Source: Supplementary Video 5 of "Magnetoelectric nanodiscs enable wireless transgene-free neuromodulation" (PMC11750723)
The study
The authors make nanodiscs (Fe3O4–CoFe2O4–BaTiO3, about 250 nm wide) designed to turn magnetic fields into electric potentials, place them on neurons, and test whether and how a magnetic field then affects the cells, in culture and in mice.

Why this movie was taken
It belongs to the tests of mechanism. Primary hippocampal neurons from newborn rats express the calcium sensor GCaMP6s (green, brighter when calcium rises) and carry nanodiscs, which are not labelled. The bath contains 20 µM CNQX and 100 µM AP5 ("APV" on the frames), blockers of glutamate receptors, to reduce synaptic transmission. The field is applied in 2 s epochs (220 mT constant plus 10 mT alternating at 150 Hz); epoch times are not given with the movie. Single panel after an opening title card. Calcium imaging was generally done at 1 frame per s; the printed clock, apparently min:s, reads 05:25 at the end. No scale bar is visible in the frames supplied.

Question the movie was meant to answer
With these receptors blocked, does calcium in the neurons change over the recording, and if so in which cells and when?

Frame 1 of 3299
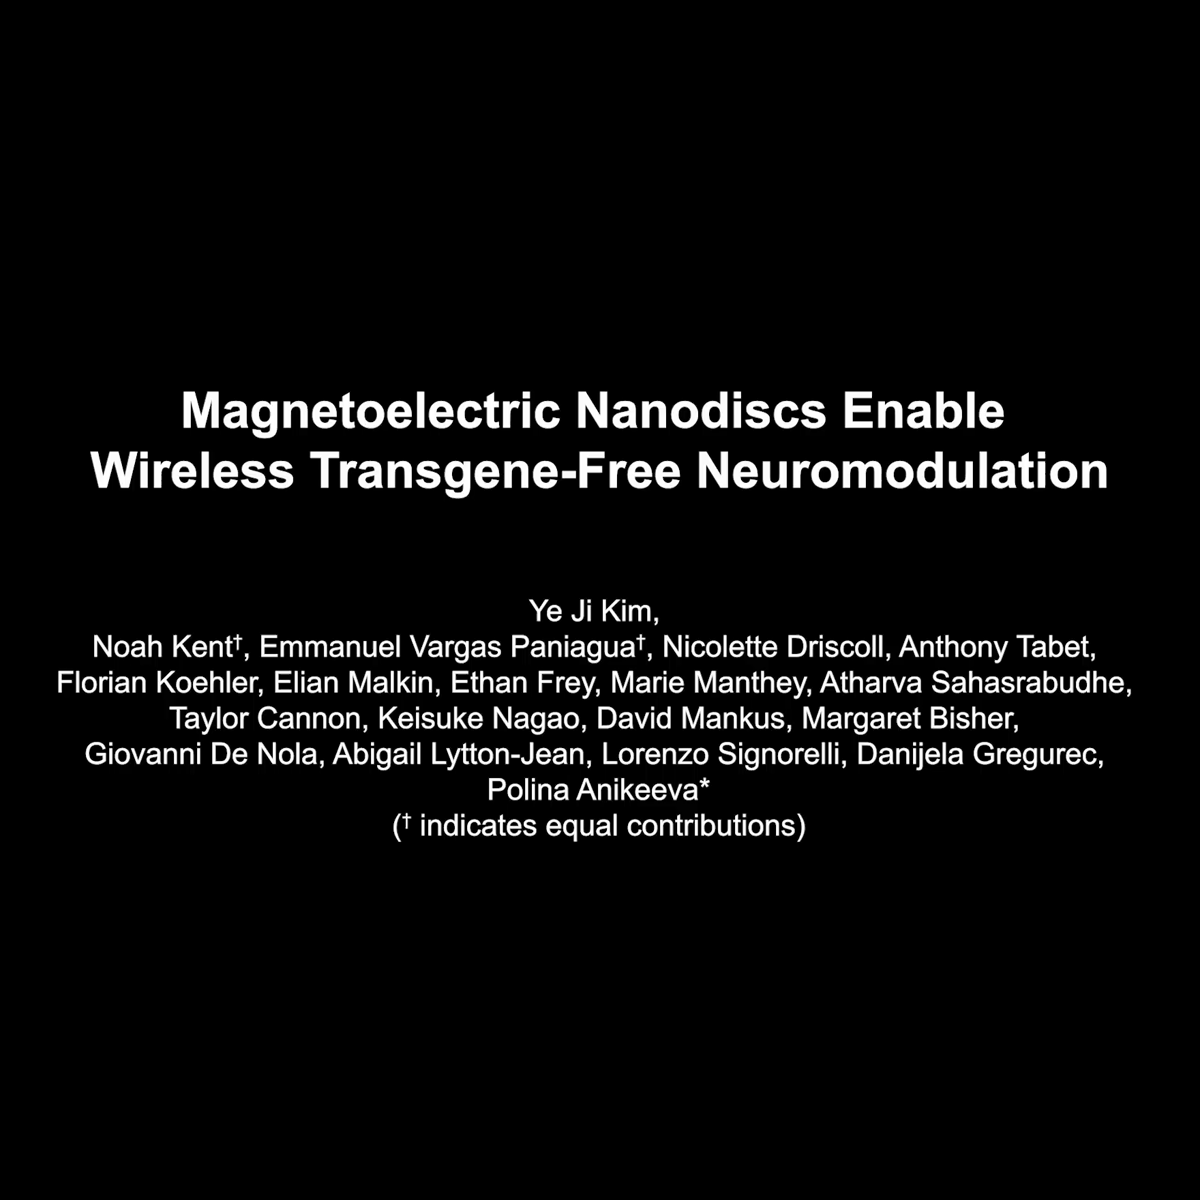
The system is a culture of hippocampal neurons from newborn rats, which form a network in the dish. Each neuron holds a resting potential across its membrane. Depolarization opens voltage-gated sodium channels, the cell spikes, and voltage-gated calcium channels then admit the calcium that GCaMP6s binds and reports. The sensor decays over about a second or more, so at roughly one frame per second a burst would appear as one rise, and single spikes may be missed.

In such cultures, glutamate acting on AMPA and NMDA receptors normally spreads firing from cell to cell, often as network-wide bursts. CNQX blocks AMPA/kainate receptors and AP5 blocks NMDA receptors, so this recurrent excitation should be largely silenced. Calcium rises that persist would therefore more likely begin within each neuron, perhaps because nanodiscs on its membrane depolarize it locally during a field epoch. Intrinsic firing, residual transmission, calcium release from stores and mechanical or thermal effects of the discs remain alternatives, and timing will be hard to assign without the epoch times.

The neurons' state is still unknown: this frame is only the title card, with no cells shown, and its claim is not evidence from this recording. The first culture frame must supply the baseline.

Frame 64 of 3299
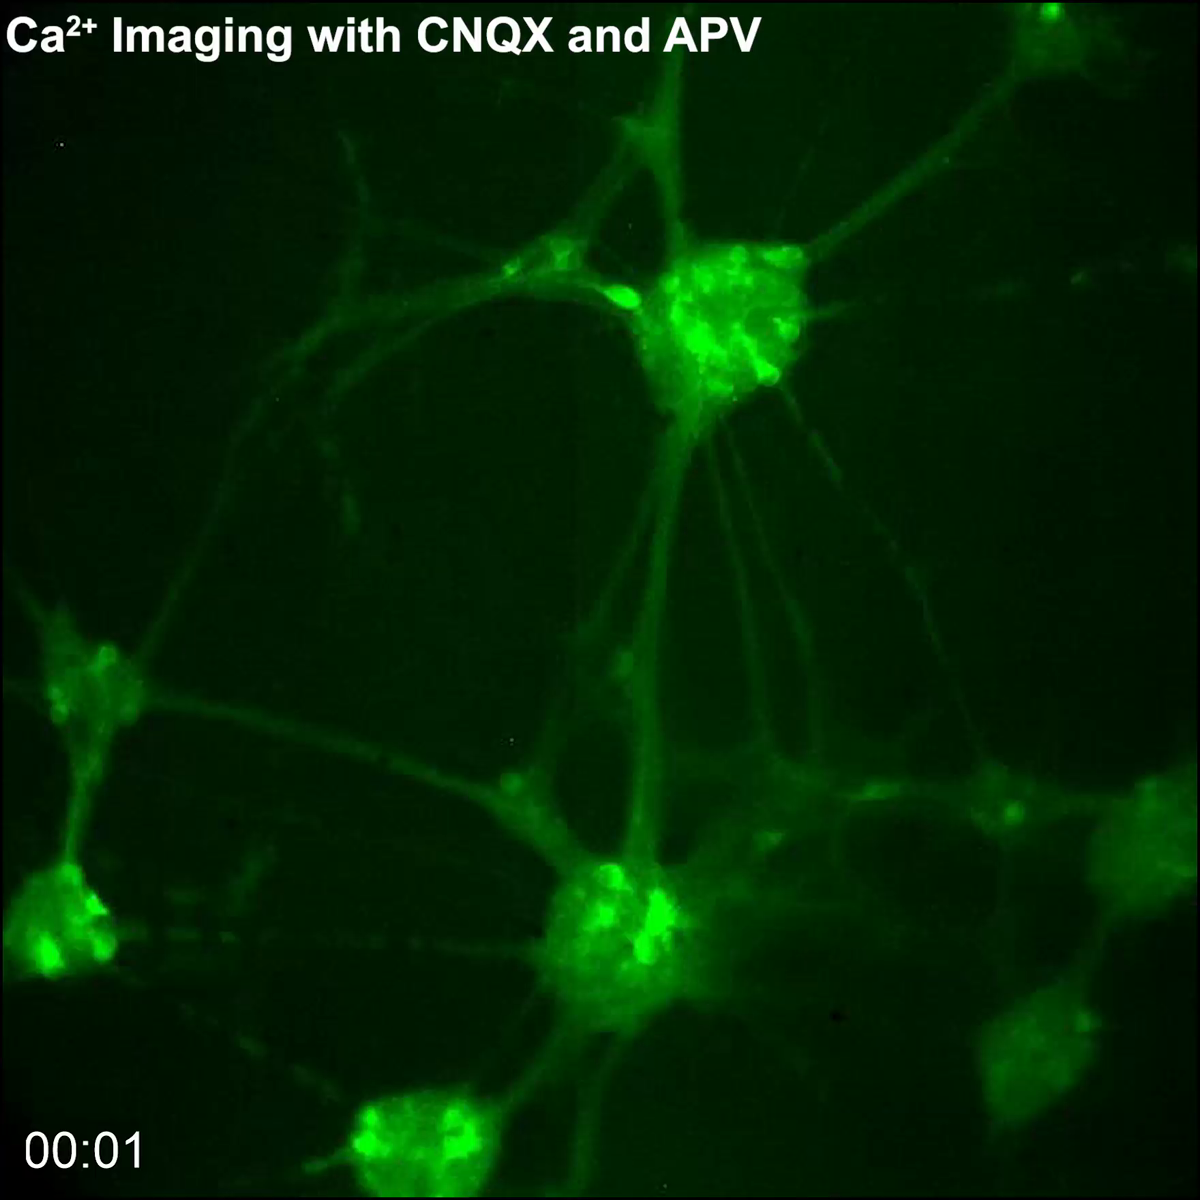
The neurons are already clearing calcium as the recording opens, rather than sitting at rest. Within the first second or two GCaMP6s falls by roughly 8–17% in the clumps and in the small cluster beside the upper one, with no new rise spreading through the network. A fall this quick suggests the end of a shared discharge that began before the first frame, although the start of illumination could also bleach some sensor. These cells have gathered into clumps joined by thick bundles, in which many axons and dendrites probably run together, while finer processes, some beaded, cross the gaps between them.

Within each clump a few cell bodies are much brighter than their neighbours. That could reflect more sensor, higher resting calcium or overlapping cells, so brightness alone does not mark a cell as active; a change from its own baseline would.

The blockers leave other routes between the cells open. GABA receptors are not blocked and, in young cultured hippocampal neurons, GABA-A activation depolarizes the cell and raises calcium (PMC3158756); gap junctions may also link cells. So a later rise shared across clumps would not by itself prove that each cell was driven directly.

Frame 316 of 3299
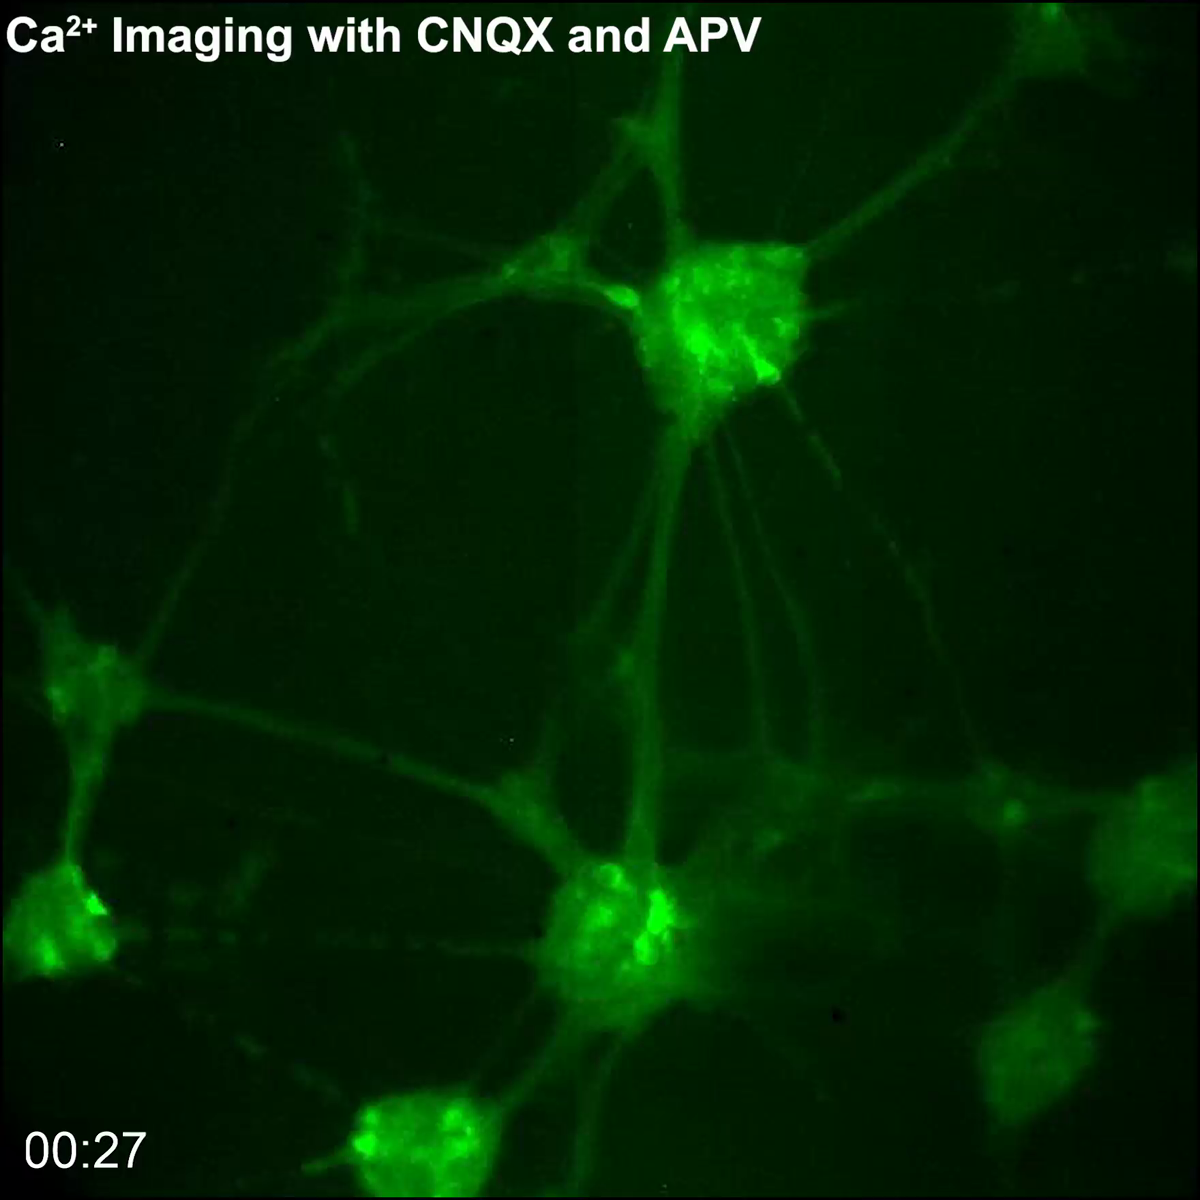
The neurons finish clearing calcium within about 5 s and then hold a flat baseline to 00:27, with no calcium rise spreading through the clumps or bundles. The whole fall since the first culture frame is large and uneven: about half of the resting signal in the small cluster beside the upper clump, a third or more in the two left-hand clumps, but only 13–19% in the upper, central, bottom and lower-right clumps. Almost all of it is over by 00:05.

Bleaching should dim similar cells by similar fractions and would not stop so abruptly, so the recording probably opened on the tail of a shared discharge, whose calcium pumps and exchangers then cleared. Saturation hides any change in the brightest cell bodies.

The flat 20 s that follow are the safer baseline. If a discharge did precede the recording, the network could fire as a group with AMPA and NMDA receptors blocked even before any marked field, though nothing here shows its onset. The lack of new shared bursts fits reduced glutamate transmission but, without a recording before the drugs, does not prove it.

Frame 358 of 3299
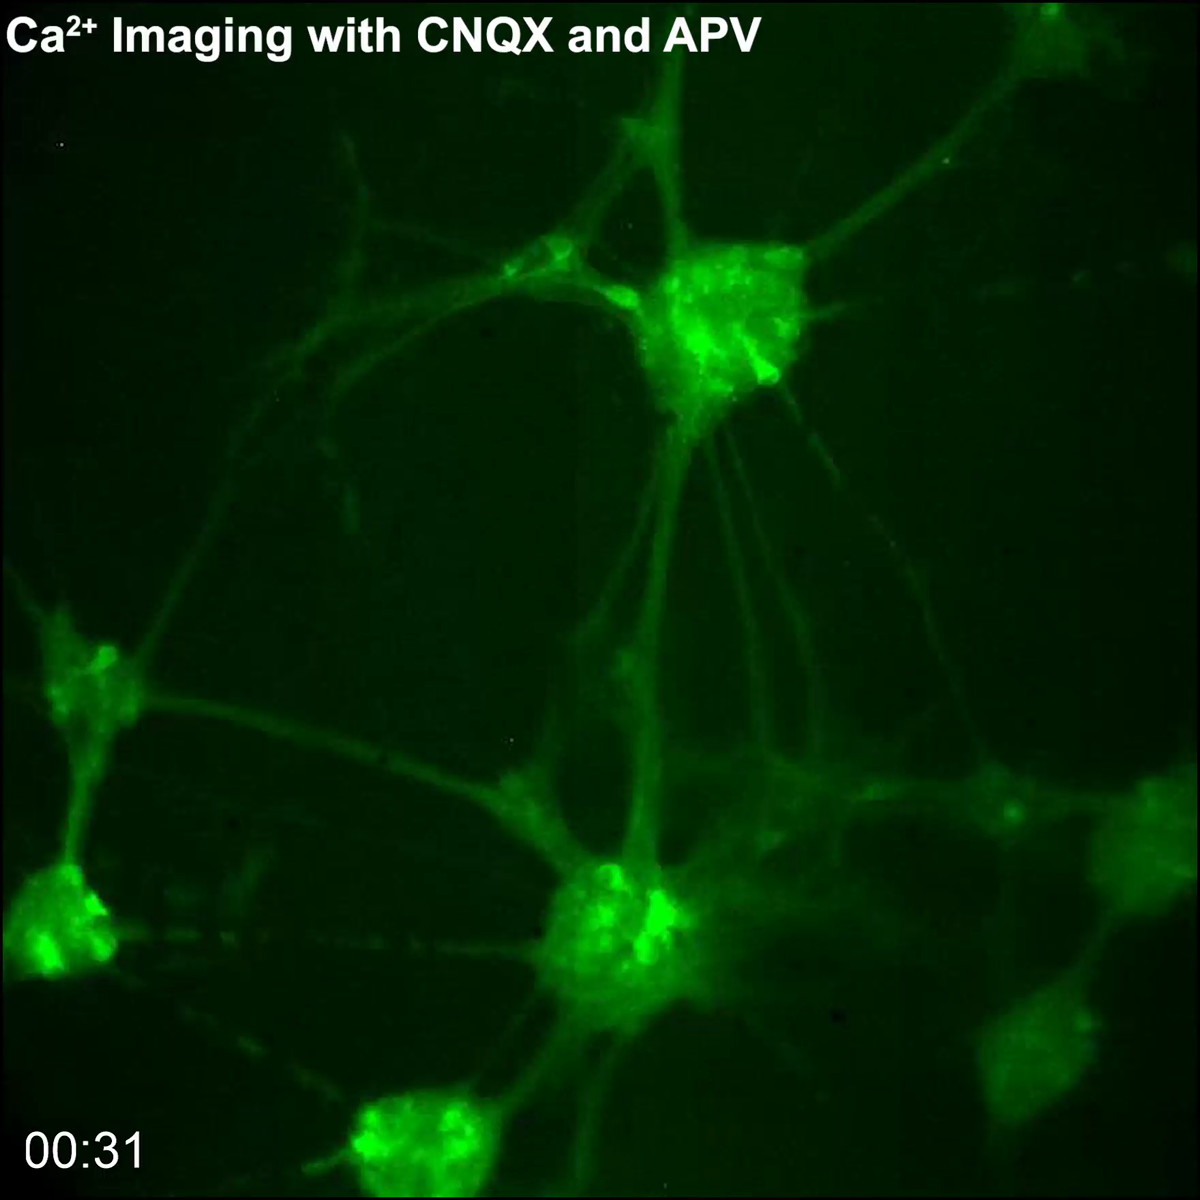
Neurons in every clump raise their calcium as the field comes on, although AMPA and NMDA receptors should be blocked. The movie labels the field ON at 00:28 and 00:29. In the first labelled sample GCaMP6s is already up; by 00:29 it stands about 55–65% above rest in the two left-hand clumps and the small cluster beside the upper clump, about 30% in the central and bottom clumps, and nearly 20% in the upper clump. The dim lower-right clump gains a similar fraction to the upper one. By 00:31 much of the signal in the long bundle between the upper and central clumps has gone, while left-hand somata still hold about half of theirs.

Nanodiscs may have depolarized these membranes enough to cause spiking and calcium entry through voltage-gated channels. Thin neurites, with more membrane per volume, probably clear calcium faster than somata. Cells may differ in disc load or excitability. Total signal rises across whole clumps, which refocusing would hardly do, so this is a calcium response.

Onset within one sample hides any spread between cells. One epoch cannot exclude coincidence, mechanical effects of the discs or recruitment through residual coupling.

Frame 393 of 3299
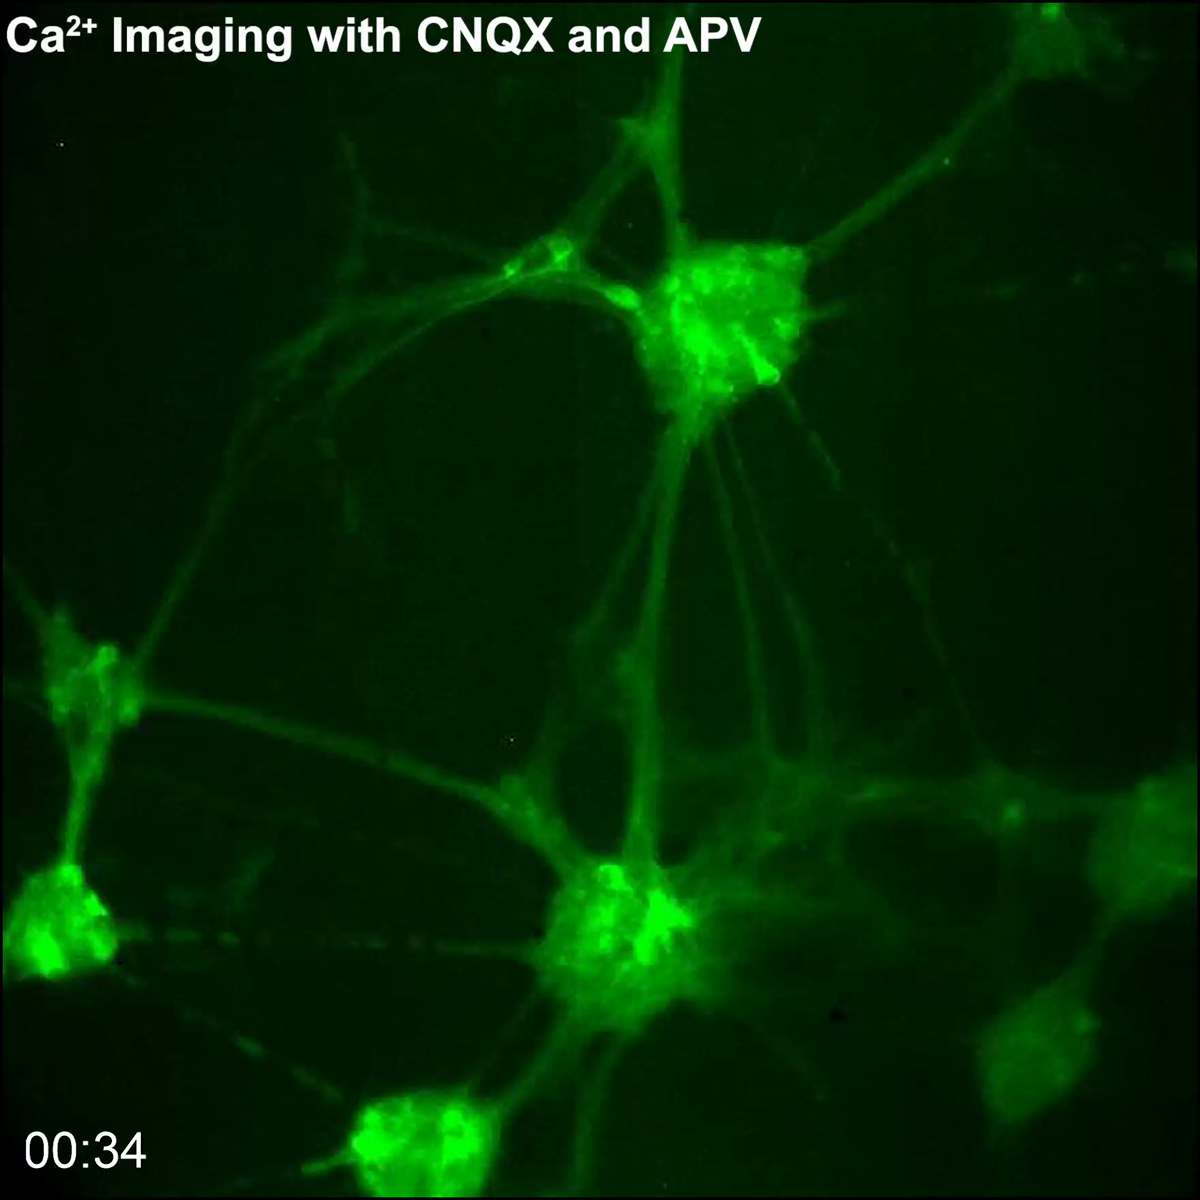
The neurons raise their calcium a second time, now with no field label showing, about 4 s after the marked epoch ended. GCaMP6s falls until 00:32, turns up slightly in the left-hand clumps, then at 00:34 jumps in every clump and the bundles joining them. The rise has the same distribution as the one at 00:28: about 60% above rest in the left-hand clumps, about 30% in the central and bottom clumps, and 10–15% in the upper and the two dim right-hand clumps.

Because somata and neurites in separate clumps rise together, the cells probably spiked as a linked group. Blocking AMPA and NMDA receptors may therefore not have fully uncoupled this network: residual glutamate transmission, depolarizing GABA or gap junctions could recruit neighbours. The field could have left the cells more excitable, producing a delayed after-discharge, or the burst may be spontaneous. The repeated distribution suggests that fixed differences between cells, such as excitability or sensor level, decide who responds most, whatever the trigger.

A rise without a field label weakens the link between the 00:28 response and the field; repeated epochs must show whether rises cluster at field onset.

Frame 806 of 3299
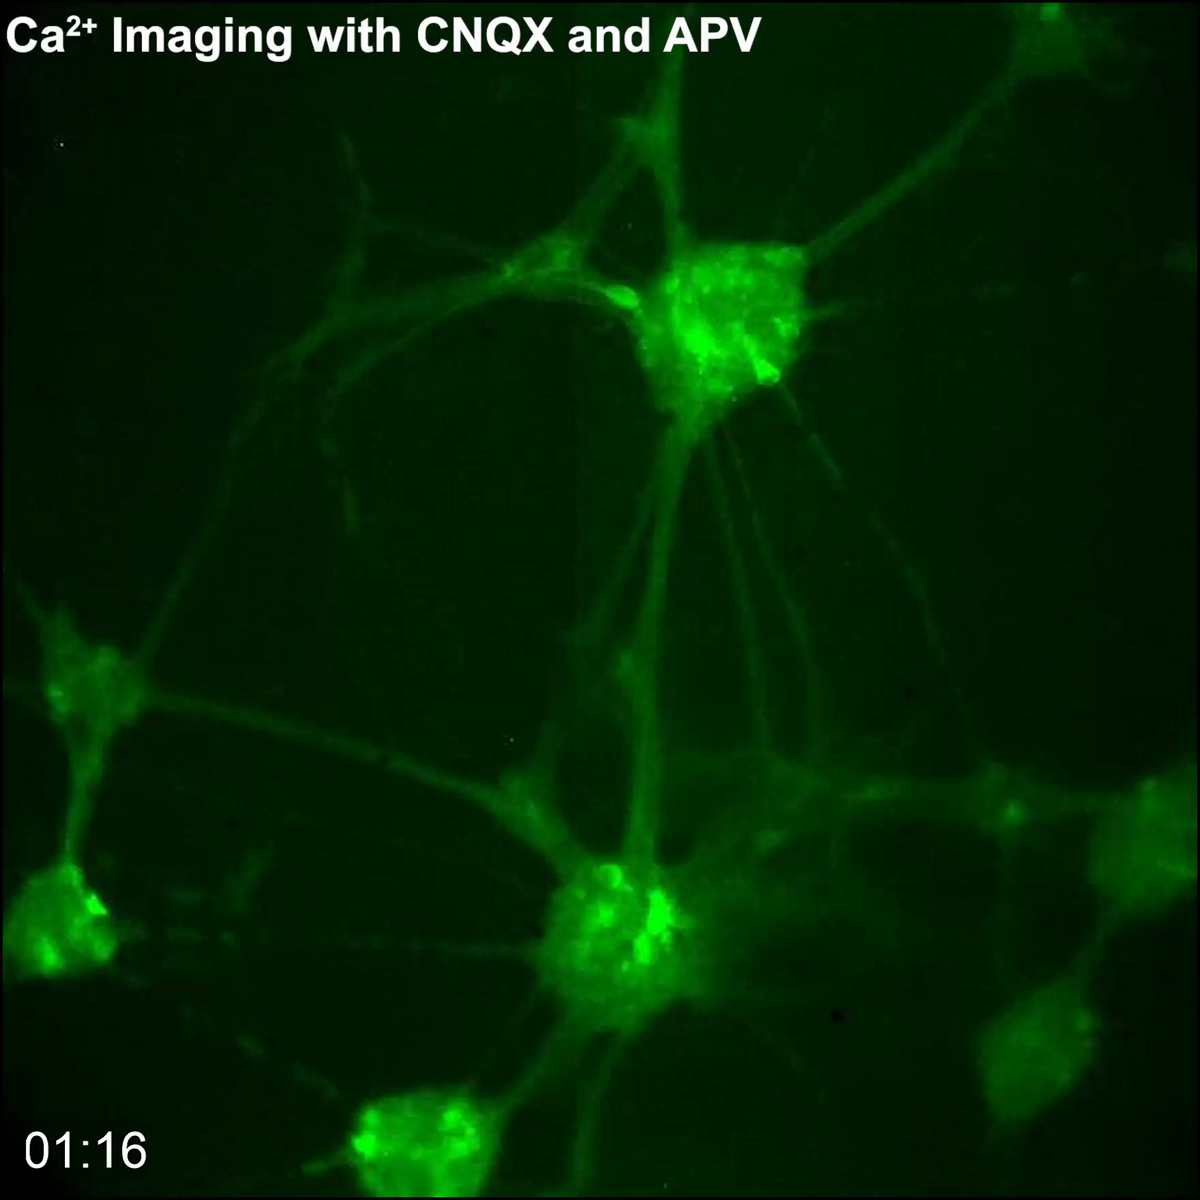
The neurons fire once more, in part of the network only, and then go quiet. At 00:37–00:38 GCaMP6s turns up again in the two left-hand clumps, to about a third above rest, and by about half as much in some cells of the bottom clump, while the upper, right-hand and most central cells keep clearing. By 00:42 all regions are back at their level before the field, and no shared rise or field label follows up to 01:16.

Three rises at 00:28, 00:34 and 00:37, the last confined to the left side, look like a train of after-discharges that loses members before it stops. Potassium currents or transmitter depletion probably raised the threshold until distant clumps no longer joined, leaving only the cells that had responded most strongly. Pumps and exchangers then restored calcium within seconds.

From about 00:45 the resting signal climbs very slowly, by roughly 2% in the large clumps by 01:16, which may reflect resting calcium recovering after the bursts. A cluster of rises next to the field epoch, with quiet before and after, makes unrelated spontaneous bursting somewhat less likely, but this remains a single marked epoch.

